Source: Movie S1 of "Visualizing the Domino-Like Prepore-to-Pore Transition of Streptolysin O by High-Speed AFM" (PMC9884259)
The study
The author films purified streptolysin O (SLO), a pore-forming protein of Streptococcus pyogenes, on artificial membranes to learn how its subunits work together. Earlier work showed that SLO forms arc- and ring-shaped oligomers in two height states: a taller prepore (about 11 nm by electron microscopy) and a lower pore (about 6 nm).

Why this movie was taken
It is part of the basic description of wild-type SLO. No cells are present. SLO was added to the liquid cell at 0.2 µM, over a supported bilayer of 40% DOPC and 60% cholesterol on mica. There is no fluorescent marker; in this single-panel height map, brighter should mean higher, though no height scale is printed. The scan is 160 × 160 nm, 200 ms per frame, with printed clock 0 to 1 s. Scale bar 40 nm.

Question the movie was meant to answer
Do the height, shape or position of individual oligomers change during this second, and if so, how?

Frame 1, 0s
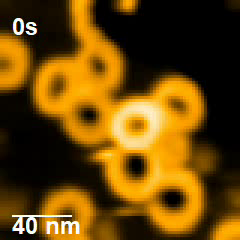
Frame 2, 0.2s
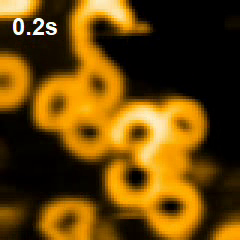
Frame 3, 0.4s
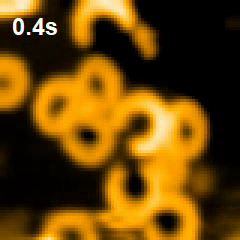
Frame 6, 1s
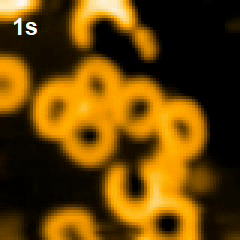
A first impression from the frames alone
One oligomer lowers in two stages: tall ring, then mixed-height hook, then low ring. Seen: the oligomer is tall all round at 0 s, low at the lower left at 0.2 s and a hook with a tall right side and lower end at 0.4 s. By 1 s it is a closed ring level with its pore-height neighbours, and earlier notes place the last drop between 0.8 and 1 s. Established: in cholesterol-dependent cytolysins the prepore stands taller than the inserted pore. Inference: descent may spread through part of the strand, pause, then finish. A tall arc leaving or sliding off a lower arc would look similar.

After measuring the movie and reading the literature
Toxin ring breaks, half-sinks, waits, then finishes
In one filmed event, a tall toxin ring breaks open, one end sinks towards the membrane, the half-sunk shape stays unchanged for three frames, and then the oligomer is seen as a low ring, which is an event the paper itself shows and plots.

Streptolysin O assembles on a membrane as a tall ring or arc (prepore) and sinks as it inserts (pore). The first reader saw one central ring go from tall, through a mixed-height hook, to low.

Two limits come first. This is one oligomer, and the test that would prove a single strand throughout, conservation of length, is inconclusive: 70 nm for the tall ring, 56-74 nm for the hook, 73 nm for the final ring from few angles, with unchanged controls scattering over 64-77 nm. The cause of the plateau cannot be tested here.

The sequence itself is real. With the green channel as height proxy, the rim is tall all round at 0 s (G 216-236). At 0.4-0.8 s it is an open hook, sloping from about 235 to 165-176. At 1 s it is a low ring, mostly 144-167. Two neighbouring rings keep their height. The three hook profiles differ by only 3-4 grey levels and are separate frames, though the front may advance slightly in the third.

One detail needs correcting. At 0.2 s the lower left is mostly a break in a tall strand, not a lowered segment; a faint low ridge leaves some doubt. The better order is break, partial descent, wait, completion.

One strand inserting from a cut end explains this best, about 85%. A departing tall arc keeps about 10%: a raised patch about 47 nm away does grow at 1 s, but it was rising since frame 1, is much smaller and never reaches the hook's height. Tip force as sole cause is unlikely; its contribution is unknown.

Mixed-height passage is clear in three of four other transition movies, S2, S4 and S7, and weaker in S5. The plateau is not: S2 changes in every interval during descent, and only one ring in S4, at a noisy edge, may pause. The pause is therefore a feature of this event, not a rule.

The paper already reports the event. Figure 2a shows this field and Figure 2c plots its heights, with the 0.4, 0.6 and 0.8 s curves superposed and 1.0 s flat near 7.4 nm. The text describes cutting, opening and one-way propagation, seen over several frames in 22 of 50 cut rings, and Figure 6 models the gradient. The Movie S1 caption, 'simultaneously', conflicts with all this. Perforin-2 also shows break-initiated propagation, with rising height. What is left is a remark on one plotted event: its front stood still, and its ring looks closed again.

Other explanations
1. A tall arc leaves or slides off a lower one (about 10%, raised). For: crowded neighbours, 200 ms frames, and a raised patch about 47 nm away that grows at 1 s. Against: tall all round at 0 s; a smooth slope at 0.4-0.8 s; the patch was already rising from frame 1, has 158 px above G 200 against 863 for the hook, and peaks at 213 with none of the hook's 300 or so px above 220; the final ring is about full size, though measured on few angles. 
2. Tip force as sole cause (about 3%; as a contributor, cannot tell). For: a deliberate 25-100 pN force converts hybrid rings (Fig. 5 a check, S7). Against: no force pulse is described for S1; in Fig. 5 the unreduced all-mutant rings show no bar (99 trials; text). Imaging force was not recorded, so it is untested here. 
3. Scan, drift or display artefact (about 2%). Against: neighbours keep height, drift is near zero in frames 3-5. 
4. Contact with the right-hand ring causes the plateau (compatible with the main explanation; cannot tell). For: the tallest patch abuts that ring, whose match is displaced about 6 px right in frames 3-5 and 3 px in frame 6. n=1, untested.

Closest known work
Nearest: PMC9884259, the source (opened): same event, same explanation. Left as new: only the emphasis that the three plotted gradients coincide, and that the opened ring appears closed at 1 s. 
PMC9418332, perforin-2 by HS-AFM (opened at passages): break, then transition propagating from the break at about 15 subunits per second, over about 1.3 s (n=8 repeats); differs in protein, acid trigger, height increase and strictly clockwise direction. 
PMC4381977, suilysin by AFM (opened at passages): prepore-to-pore imaging and inference of cooperative insertion; much slower frames. 
PMC4714976, perfringolysin O compression (abstract opening only). 
PMC9095878, gasdermin-A3 (abstract opening only).

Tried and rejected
- Duplicate-frame or display explanation of the static hook: rejected. 
- Drift as cause: rejected for frames 3-5. 
- Strand length as proof of one strand: run twice, inconclusive. First tracing caught neighbours (80.7 nm in frame 1, 63-76 in frames 2-5, 89.9 in frame 6); the stricter one gives 70, 56-74 and 73 nm with control scatter of 64-77. 
- My earlier statement that no tall material appears elsewhere at 1 s: withdrawn; a small raised patch does. 
- S4 tall area as a measure of a pause: lower-left ring too noisy (901-3238 px), although the measure does catch the upper ring's loss, 1866 to 216 to 0 px. 
- 'Low segment at 0.2 s': replaced by a break, with a low ridge left open.

